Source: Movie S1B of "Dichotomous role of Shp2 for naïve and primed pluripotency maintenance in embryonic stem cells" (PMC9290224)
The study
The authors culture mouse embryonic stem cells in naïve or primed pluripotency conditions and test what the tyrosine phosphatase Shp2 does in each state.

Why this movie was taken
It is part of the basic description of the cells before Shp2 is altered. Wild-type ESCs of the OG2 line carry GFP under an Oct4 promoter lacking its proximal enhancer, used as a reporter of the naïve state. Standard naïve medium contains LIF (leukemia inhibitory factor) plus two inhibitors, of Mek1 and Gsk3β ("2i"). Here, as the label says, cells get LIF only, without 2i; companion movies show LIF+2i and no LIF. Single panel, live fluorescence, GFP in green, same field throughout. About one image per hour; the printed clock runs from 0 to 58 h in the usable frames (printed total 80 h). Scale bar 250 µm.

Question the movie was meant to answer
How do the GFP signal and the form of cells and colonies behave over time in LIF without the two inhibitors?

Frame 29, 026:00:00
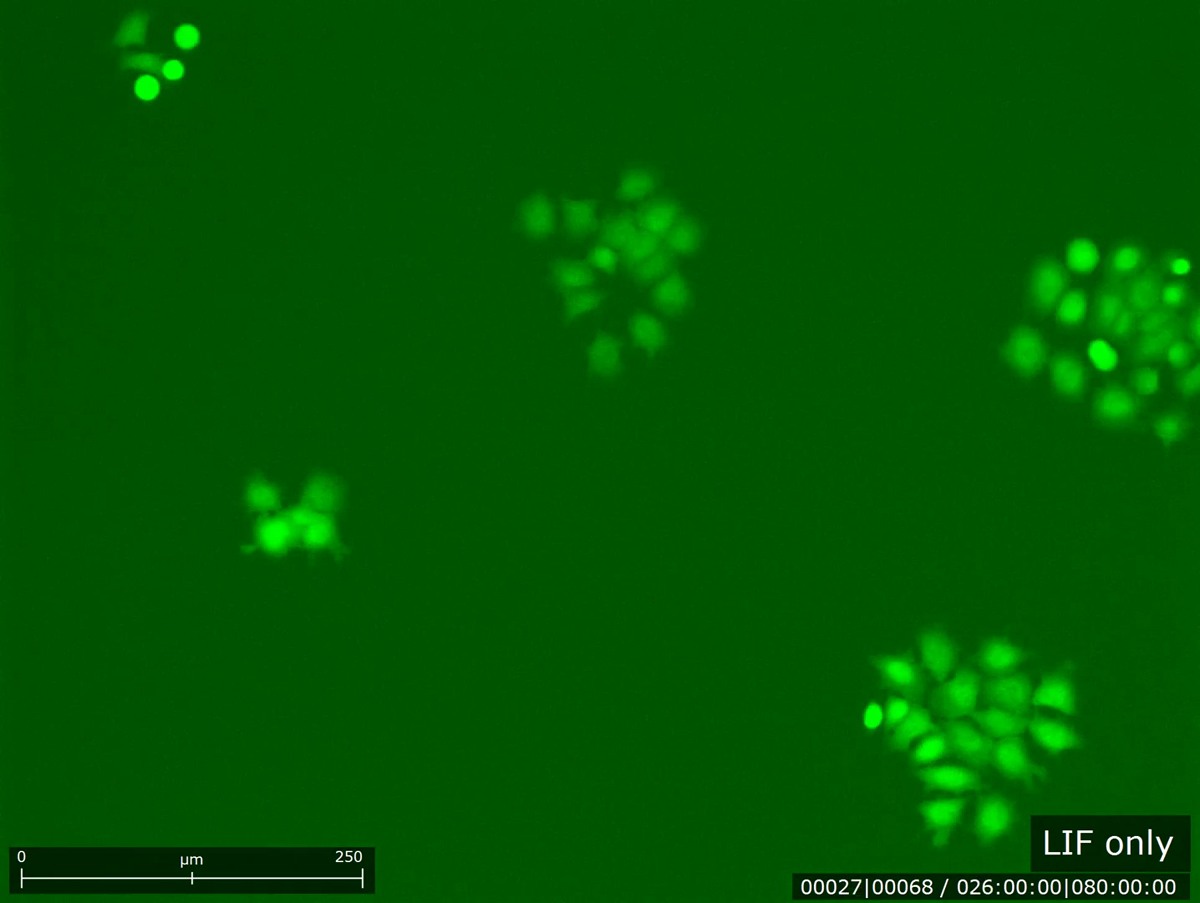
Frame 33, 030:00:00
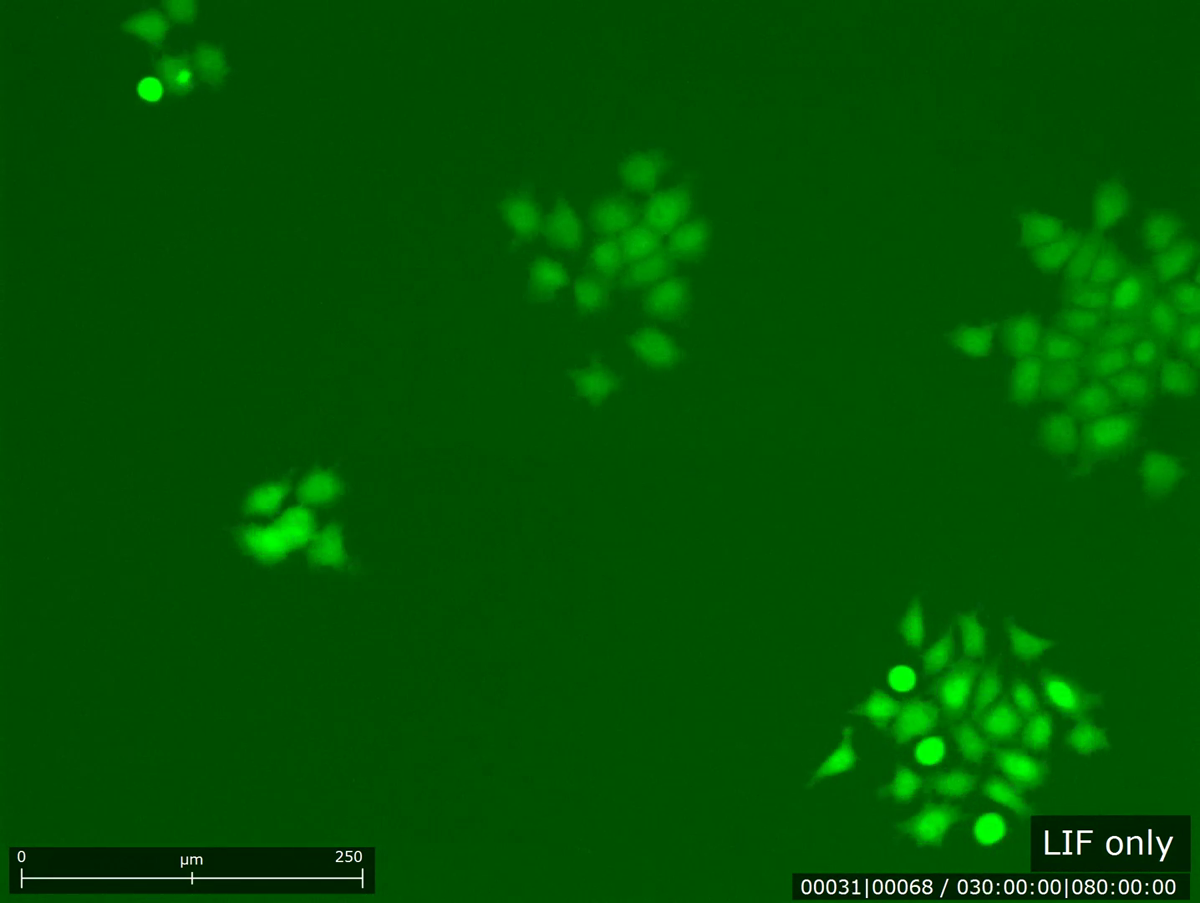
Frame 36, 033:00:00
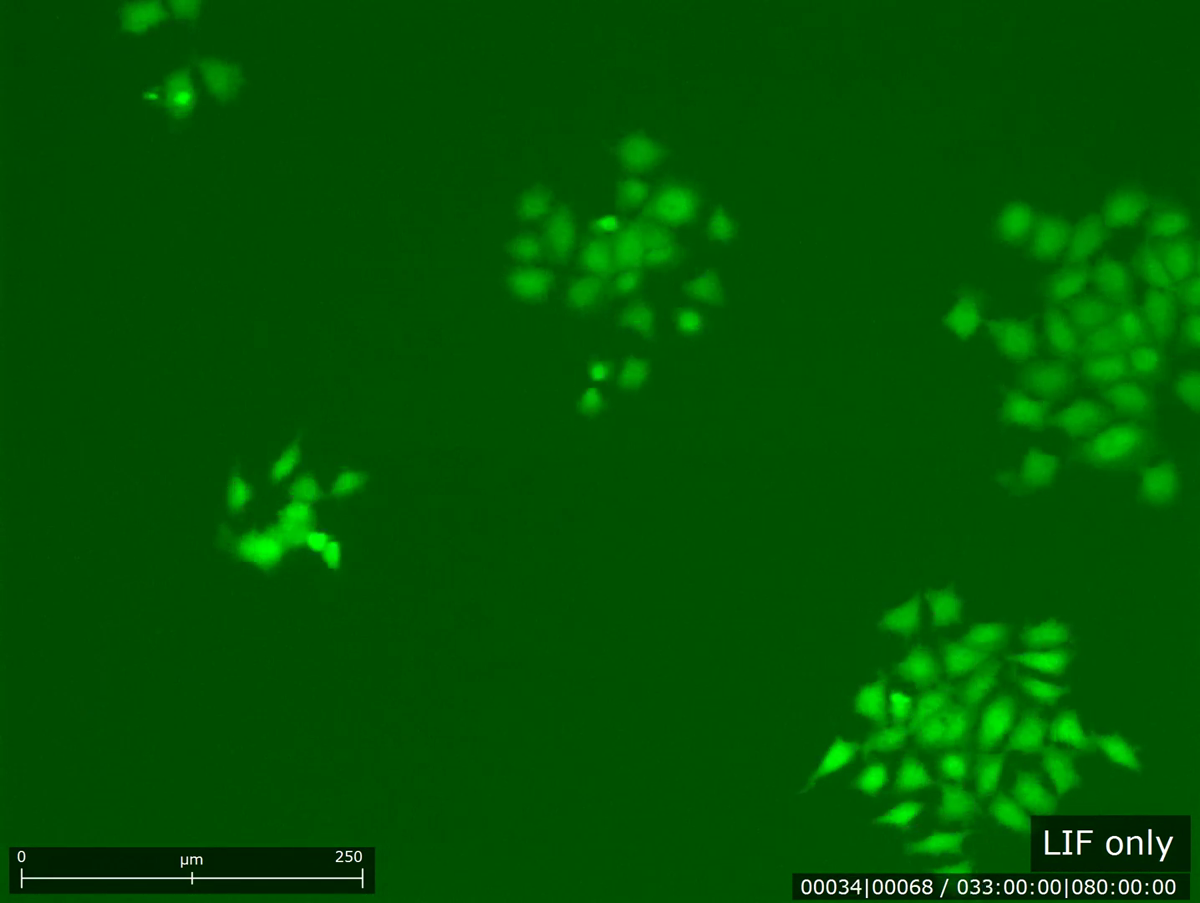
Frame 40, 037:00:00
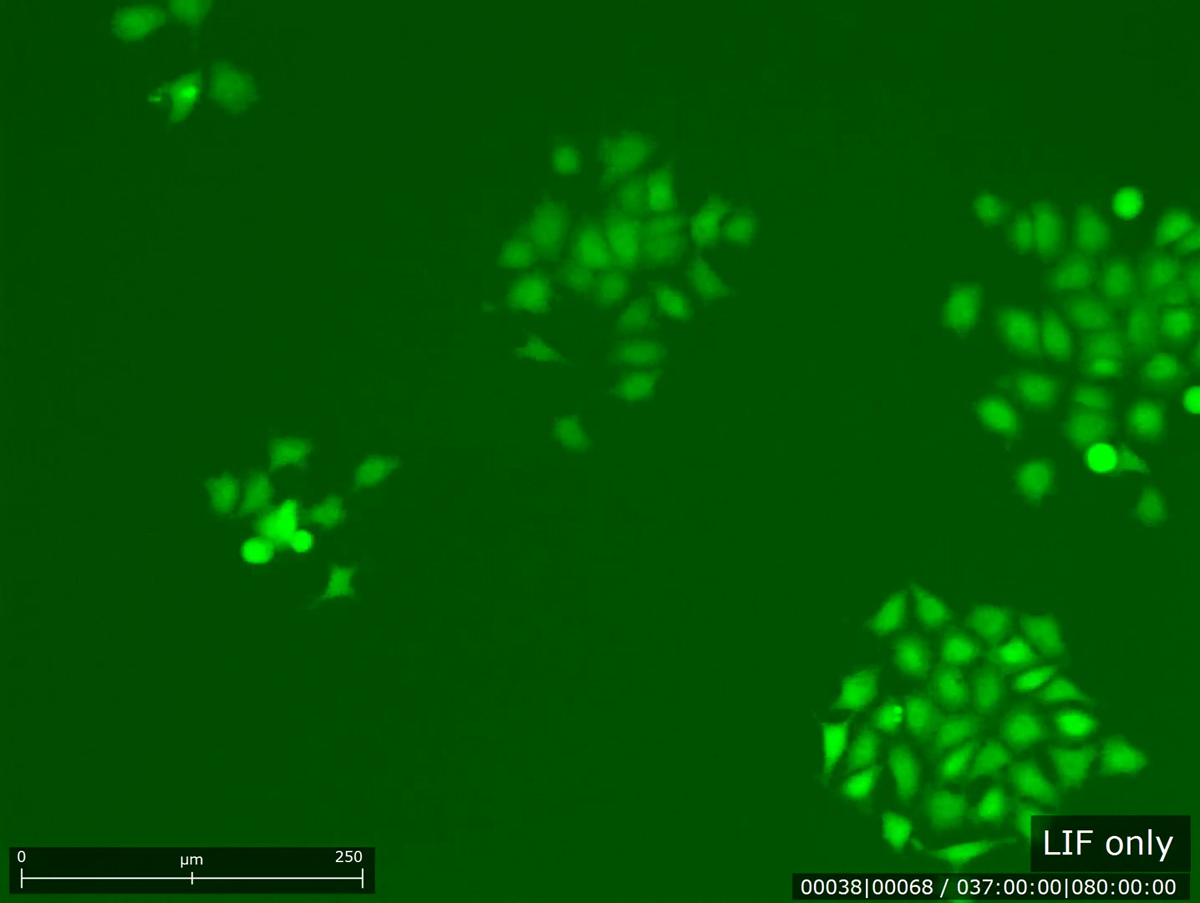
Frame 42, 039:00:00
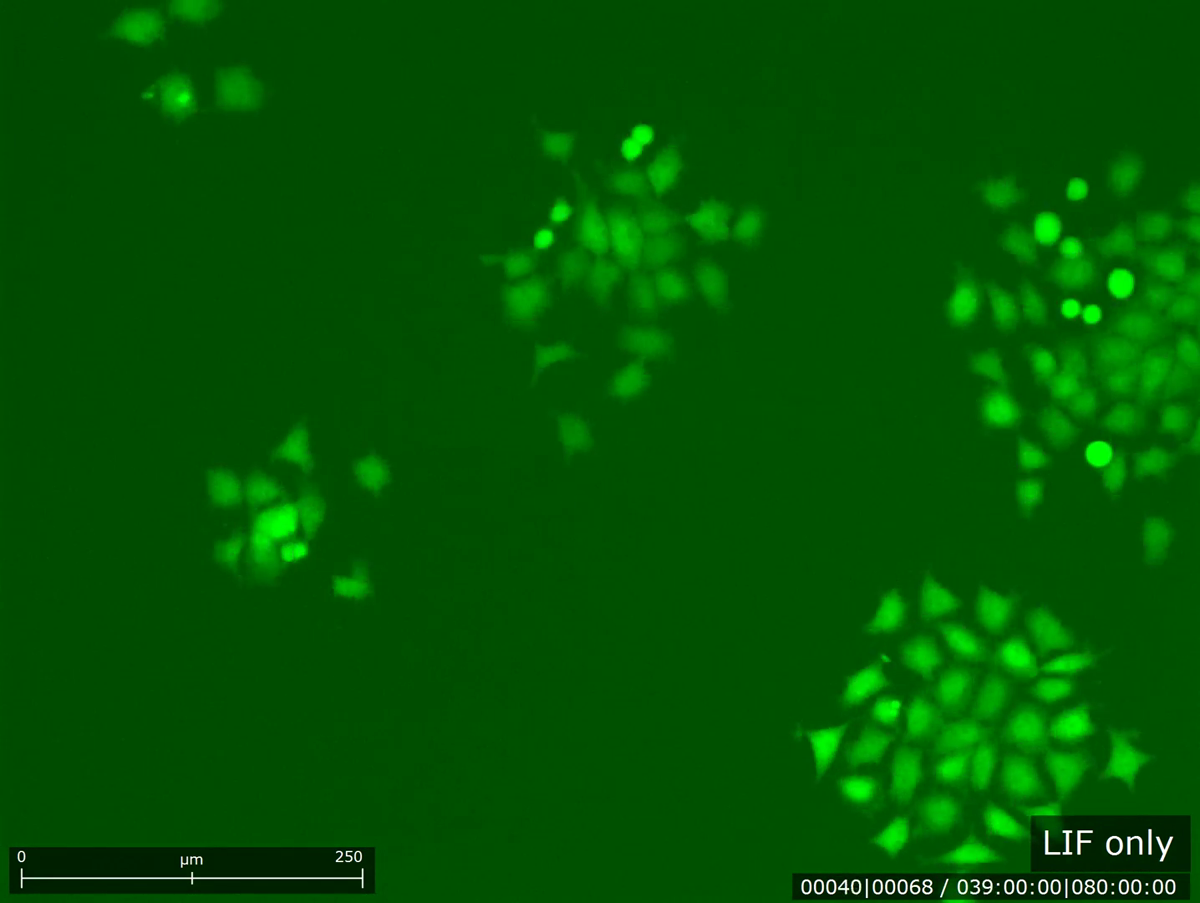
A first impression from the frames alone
Dispersal seems to happen at division: sister cells part within an hour or two, while GFP is still on. Seen: several cells leave their colony as new daughters. One daughter at the lower right colony's left edge elongates and separates at 26-28 h. Daughters at the rightmost colony's lower edge respread about 40 µm apart by 37 h, those in the upper left group about 50 µm apart by 47 h, and those in the central colony about 50 µm apart by 56 h. Known from other work: naive ESC sisters tend to stay connected after cleavage, and faster abscission has been linked to exit from naive pluripotency. Inference: without 2i, each mitosis may be the step that loosens the colony, through early abscission or failure to rebuild cadherin contacts, before the reporter falls. This would place a change in division behaviour ahead of marker loss.

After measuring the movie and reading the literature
Sisters can part early; most cells leave otherwise
In one movie of mouse stem cells without the two inhibitors, some newly divided sisters moved apart within hours, but 38 of 57 scored losses of contact with neighbours (67%) had no division in the three hours before.

The key comparison for the proposed mechanism, sister parting in LIF only against LIF+2i with bridges and cadherin labelled, cannot be made here: nothing is labelled, frames are hourly, and 2i domes do not resolve into cells. The one replication possible came out negative.

Mouse ES cells in LIF without the inhibitors flatten and scatter. The first reader proposed that this happens at mitosis, before the reporter is lost. Sister parting is real in 4 of 4 cited pairs. At the left edge of the lower right colony a cell in contact divides; its daughters are 18, 22, 30 and 41 µm apart over three hours and the outer one stays free. The others reach 45-65 µm. But two of the four mothers were clearly outside the colony before dividing and a third was 9 µm clear, a marginal gap.

Automatic detection gave 70 departures in LIF only, 91 without LIF and 1 in LIF+2i. In LIF only, 38 of 57 scorable departures (67%) were interphase and 19 (33%) followed a division within 3 h, against 7 of 59 attached margin cells (12%; pooled p=0.007). That enrichment speaks for the reader, but it is fragile: neither round is significant alone, round 1 vanishes if unclear cases go against it (p=0.79), events are not all independent, and telophase sisters touch by construction. About 11 of the 19 mothers looked loose beforehand, a check not applied to the other groups. Without LIF, 4 of 28 departures and 3 of 25 controls followed a division.

Two measurements also go against my reading. Post-division partings last longer (75% of 16 against 37% of 30 still free at 6 h), and half the interphase departures have closed again by 2 h, so some may be threshold flicker. Division may thus matter more for lasting departures than the 33% suggests.

The simplest reading is general loosening through the cell cycle, with division at most a contributor. The cause is untested. The nearest paper opened, PMC7594744, reports naive sisters bridged for about 8 h and faster abscission on exit; what remains new is one unreplicated count.

'GFP still on' is true but uninformative: departing cells match neighbours, and flow cytometry shows lowered, not absent, GFP at 60 h (Fig. 1B). The paper reports loss of dome shape and Fig. 2D shows scattering; Fig. S1A was not available. Limits: one reader, one field per condition, partly blind first round.

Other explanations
The rivals overlap, so the figures do not add to 100%.

(a) Division is the main step that loosens the colony (first reader): about 10%. For: event 1; 19/57 vs 7/59; longer-lasting partings. Against: 38/57 interphase; 0 of 1 replication; 2-3 of 4 cited mothers already free. As a minor contributor: about 35%.

(b) Early abscission on exit from naive pluripotency: untested. For: cited sisters reach 41-65 µm within 2-4 h, while published bridges last 8.2 h in naive ESCs and shorten on exit (PMC7594744). Against: no bridge label; a thin, GFP-poor stretched bridge is not excluded.

(c) Geometry and scoring: about 45% that it explains much of the enrichment. For: telophase sisters count as touching by construction; 7 of 70 events were only rounding; round 1 loses its effect if unclear cases go the other way (p=0.79). Against: 75% of post-division partings are still free at +6 h.

(d) Dying or floating cells: <5%. Debris was excluded by eye; the cited daughters respread and crawl.

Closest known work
PMC7594744 (Chaigne 2020; opened, passages) is the nearest. Same: mouse ESCs leaving 2i/LIF; exit follows division; naive sisters stay bridged 8.2 ± 3.8 h (HeLa 1.5 ± 0.5 h) and abscission shortens on exit. Differs: N2B27 without LIF, REX1 reporter, tubulin bridges; no colony departure in the passages read. Left as new: only a count of contact loss after division against interphase in one LIF-only field.

Not opened, abstract or opening only: PMC3898852 (LIF withdrawal raises substrate adhesion and spreading); PMC5216394 (flattened mESCs without 2i); PMC5702049 (30% of sisters separate after cytokinesis in intestinal organoids); PMC7132200 (Drosophila cells lower E-cadherin on mitotic rounding).

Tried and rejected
First segmentation missed isolated cells, fixed in a check. Automatic telophase-pair search gave 265 candidates in the main movie, 221 of them late; the sheets showed debris, duplicates and a compact bright cluster among true divisions, so no division total or sister-distance distribution is reported. S2A, S2C and S2D judged unsuitable for lineage scoring. LIF+2i sister distances not measurable in domes. Order relative to GFP loss not readable: display steps and reporter stability.

